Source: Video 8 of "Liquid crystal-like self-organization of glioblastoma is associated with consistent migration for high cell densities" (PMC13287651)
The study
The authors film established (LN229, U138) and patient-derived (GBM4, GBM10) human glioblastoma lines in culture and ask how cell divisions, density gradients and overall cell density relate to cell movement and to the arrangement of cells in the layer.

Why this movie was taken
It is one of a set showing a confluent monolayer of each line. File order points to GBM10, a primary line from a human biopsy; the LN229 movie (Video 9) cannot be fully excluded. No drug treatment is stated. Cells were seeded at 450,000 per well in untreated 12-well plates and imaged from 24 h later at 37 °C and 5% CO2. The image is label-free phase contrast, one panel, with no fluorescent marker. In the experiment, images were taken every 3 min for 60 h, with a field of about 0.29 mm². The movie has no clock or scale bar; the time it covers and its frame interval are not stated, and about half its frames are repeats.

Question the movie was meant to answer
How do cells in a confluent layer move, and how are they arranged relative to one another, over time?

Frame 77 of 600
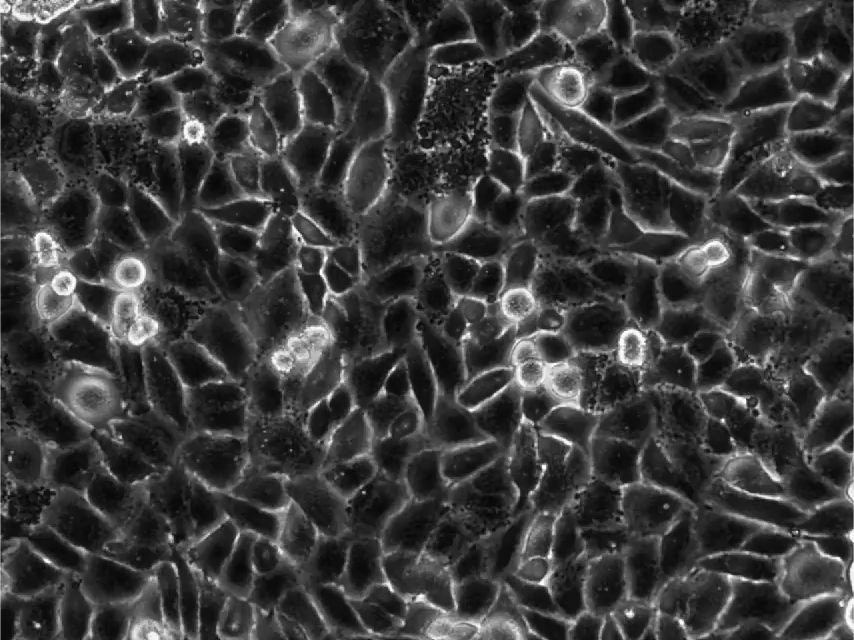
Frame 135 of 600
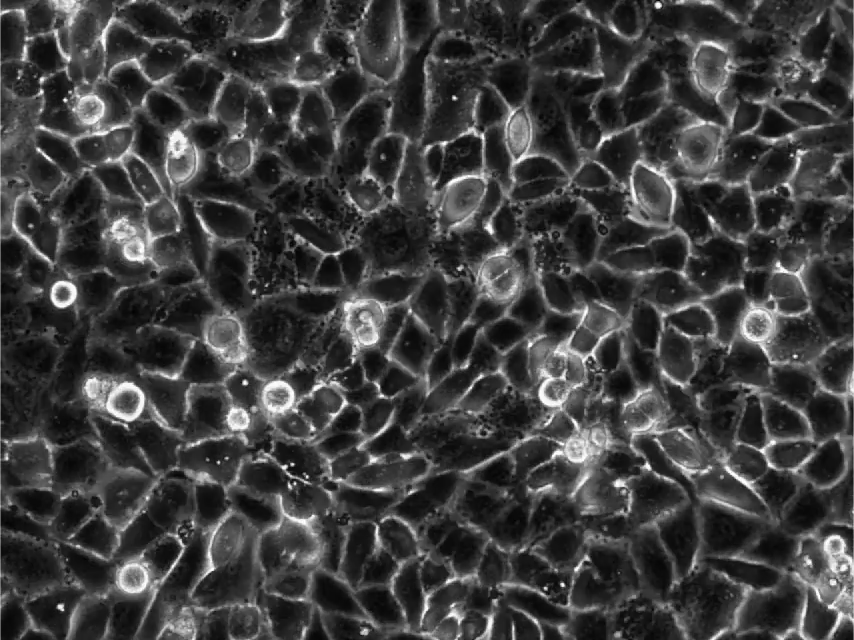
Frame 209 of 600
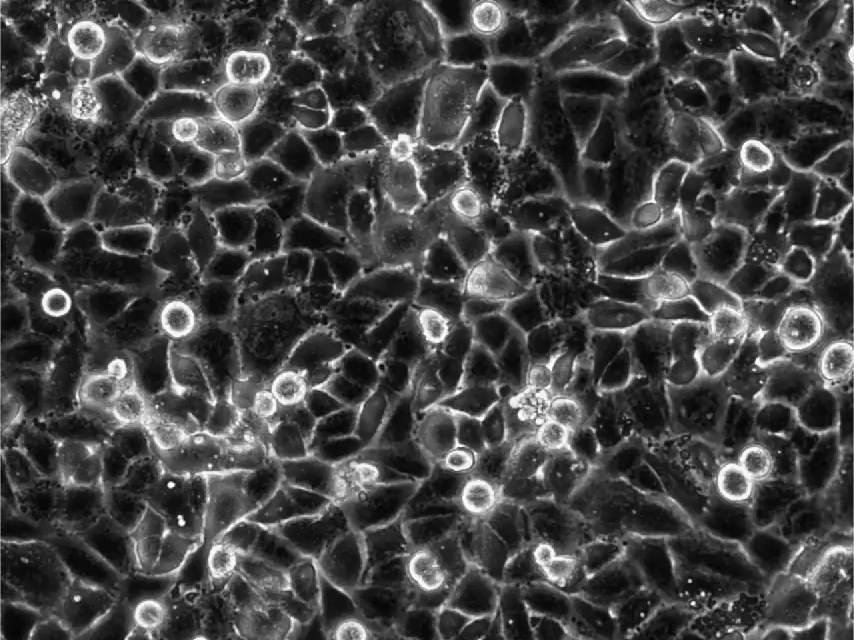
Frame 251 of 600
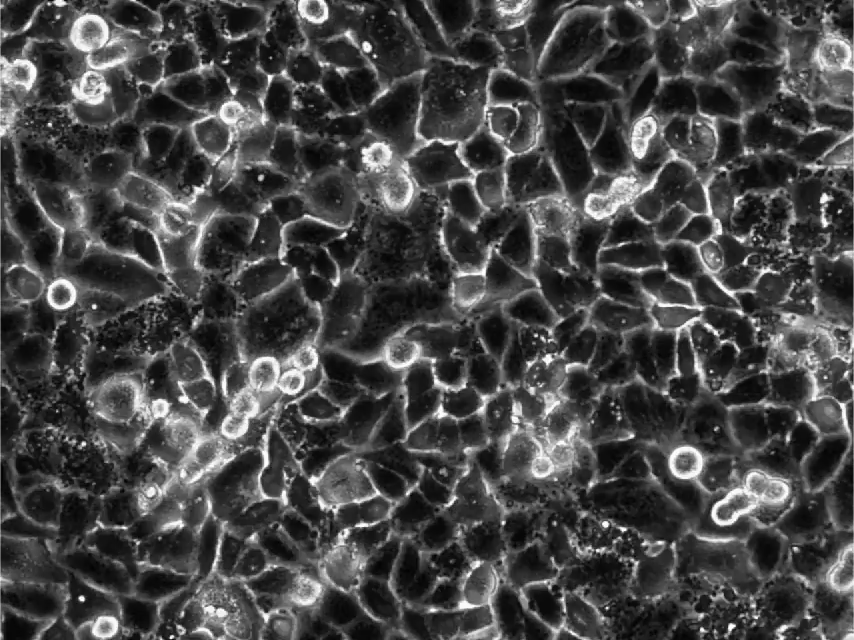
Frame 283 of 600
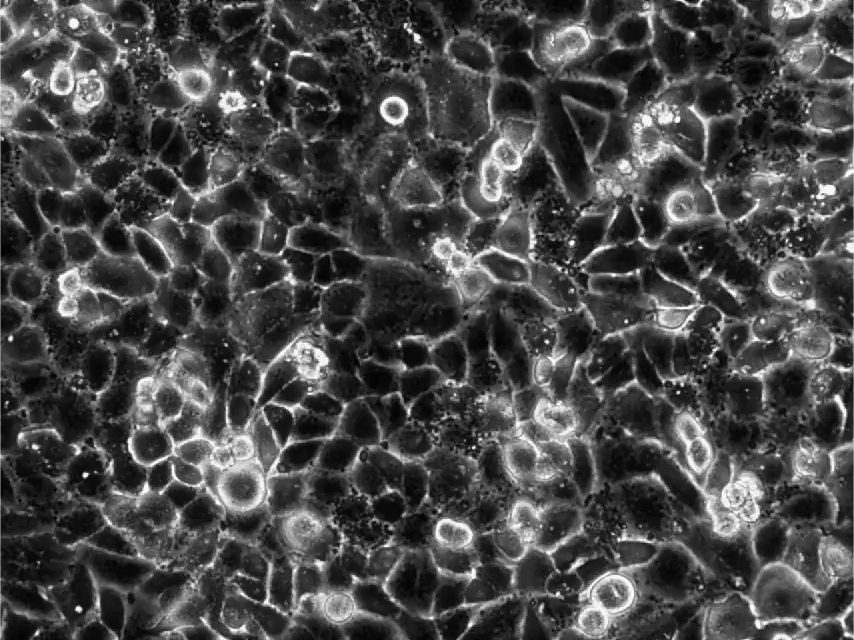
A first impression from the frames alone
A single resident cell works as a regular oscillator, switching between a globule-filled flat state and a smooth dome. Seen: the same site is granular at frames 154, 188, 223, 257, 291 and 325, and smooth or domed at the sheets roughly midway between (171, 206, 240, 274, 308, 342). This fits a period near 34-35 frames held for several cycles; dense viewing for the notes gave about 35. The outline is largely kept, so migration in and out is a poor explanation. Known: cells can show rhythmic cortical contraction, usually on much shorter time scales. Inference: a slow actomyosin, calcium, volume or gene-expression rhythm may drive one giant, probably polyploid cell. Nothing in the background predicts this. The real period is unknown because the movie has no time scale.

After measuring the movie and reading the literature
One cell blisters and smooths in regular rhythm
In one film of a crowded layer of brain tumour cells, one large cell switched between a surface covered in dark round blister-like globules and a smooth, often bright surface, starting a new round about every 36 video frames (eleven starts in a row), a rhythm not found over a whole cell elsewhere in that film.

What cannot be tested comes first. This film has no membrane, myosin, calcium or height signal and no inhibitor, so cause and mechanism stay open, and everything rests on one cell in one field.

In that cell the observation is real. In one state it is packed from rim to centre with small dark globules; in the other it is smooth, and often a bright dome. The two alternate on the contact sheets. At full frame rate the switch is abrupt: smooth at frame 179 and covered at 180; covered at 303, smooth at 304 and domed by 306. The globules are re-arranged between frames, so they are not fixed debris. The side borders can be followed from about frame 50 to 500, drawing in slightly in dome phases: one cell, not a series of visitors.

A globule index gives eleven onsets between frames 55 and 470, spaced 35.8 frames apart, standard deviation 3.8. None of 2,000 random surrogates matched the two-cycle score, although the cell was picked for its looks. In the map this cell's outline holds 78 high sites and the next patch 4. Against a strict clock, the first intervals are 13-17 frames and two late ones 56 and 43; simpler texture and brightness measures were weak, and spectral concentration was only in the top 11% of sites. Correlation with the rest of the field is 0.28, and with nearby sites 0 to 0.35: weak, not absent. One 10-site patch late in the film was not viewed. Two other confluent movies, of other lines, gave no whole-cell case.

The first reader's oscillator is thus supported as a pattern but not as a mechanism. The best reading is episodic blebbing over the cell surface alternating with a smooth, contracted state. Vacuoles remain the main rival. Polyploidy is not shown. Two divisions that stay round for about 6-8 frames, with 600 frames against the stated 60 h, suggest 6 min per frame and a period near 3.5 h; this is inference.

The paper's text, as read and searched, its supplement text and Figure 7 do not mention the rhythm. The images of Figures 1-6 and Supplementary Figure 10 were not opened. The nearest opened paper, PMC2705188, describes drug-induced cortical contractions that its authors say are not blebbing. What is left as new is the slow, repeated switching in an untreated attached cell. Next test: time-stamped raw frames from the other fields of this line, to count such cells, then membrane and myosin labels, calcium and cell height, with and without a ROCK inhibitor.

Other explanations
1. Intracellular vacuoles filling and collapsing, not surface blebs: rim position and fast turnover favour blebs, but label-free phase contrast cannot exclude this. About 15%.
2. A local layer-wide mechanical or medium rhythm that this cell reports: nearby correlations 0 to 0.35, rest of field 0.28. About 10%.
3. Chance regularity among many blebbing cells: 0 of 2,000 surrogates, but the cell was selected for looking periodic, and early and late intervals are irregular; the field map (78 sites against 4) argues against. About 7%.
4. Cells migrating in and out: borders are followed through the regular run. About 3%.
5. Repeated failed mitoses: no true round-up or division seen in the viewed sheets. About 3%.
6. Focus or illumination cycle: confined to one cell outline, only a weak whole-field signal. About 2%.
7. Bare plastic with debris: globules are renewed and a smooth cell returns within a few frames. About 1%.

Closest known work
Nearest opened: PMC2705188 (opened by passages). RhoA- and actomyosin-dependent cortical contractions after nocodazole; the authors say these are not membrane blebbing. Same: contractile cortex activity in single cells. Different: drug-induced, includes mitotic cells, and no slow alternation of globule-covered and smooth states in the passages read. What is left as new: the slow, repeated on/off gating in an untreated attached cell in a confluent layer. Its references name classical cortical-oscillation papers (Paluch 2005; Pletjushkina 2001), which I did not read and which may be closer.
Not opened, abstract openings only: PMC4773234, spontaneous blebs in sub-confluent mesenchymal precursors, no slow cycle given; PMC4632591, calls the growth and retraction of individual blebs an oscillatory form of dynamics; PMC13244296, asynchronous calcium oscillations and MLCK dynamics in flat MDCK layers, a possible mechanism; PMC9957731, time-lapse of polyploid giant cancer cells, no blebbing rhythm mentioned.

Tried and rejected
Raw high-pass texture at a fixed site was noisy, because dome phases also have contrast. Frame-difference and brightness autocorrelation at the exact centre were weak or gave no peak; several non-target sites scored higher on brightness there (best 0.67, lag 60). Spectral concentration at one target site was only in the top 11%. The normalised dark-globule index, chosen after these, gave the clean result, so some analysis choice is involved; the eye-visible alternation does not depend on it.
Other sites with brightness cycles, (650,100) and (720,620), were viewed: passing, rounding or clustered cells; near (720,620) granular and domed forms alternate irregularly. A 10-site patch near (316,307), lag 30, score 0.46, frames 200-600 was not viewed and could be a second, weaker case. The number of cells with granular episodes was not counted. The automatic mitosis detector mostly picked cell junctions; only two visible divisions were used. Seven literature searches returned no hour-scale whole-cell bleb rhythm; paywalled papers are not covered.

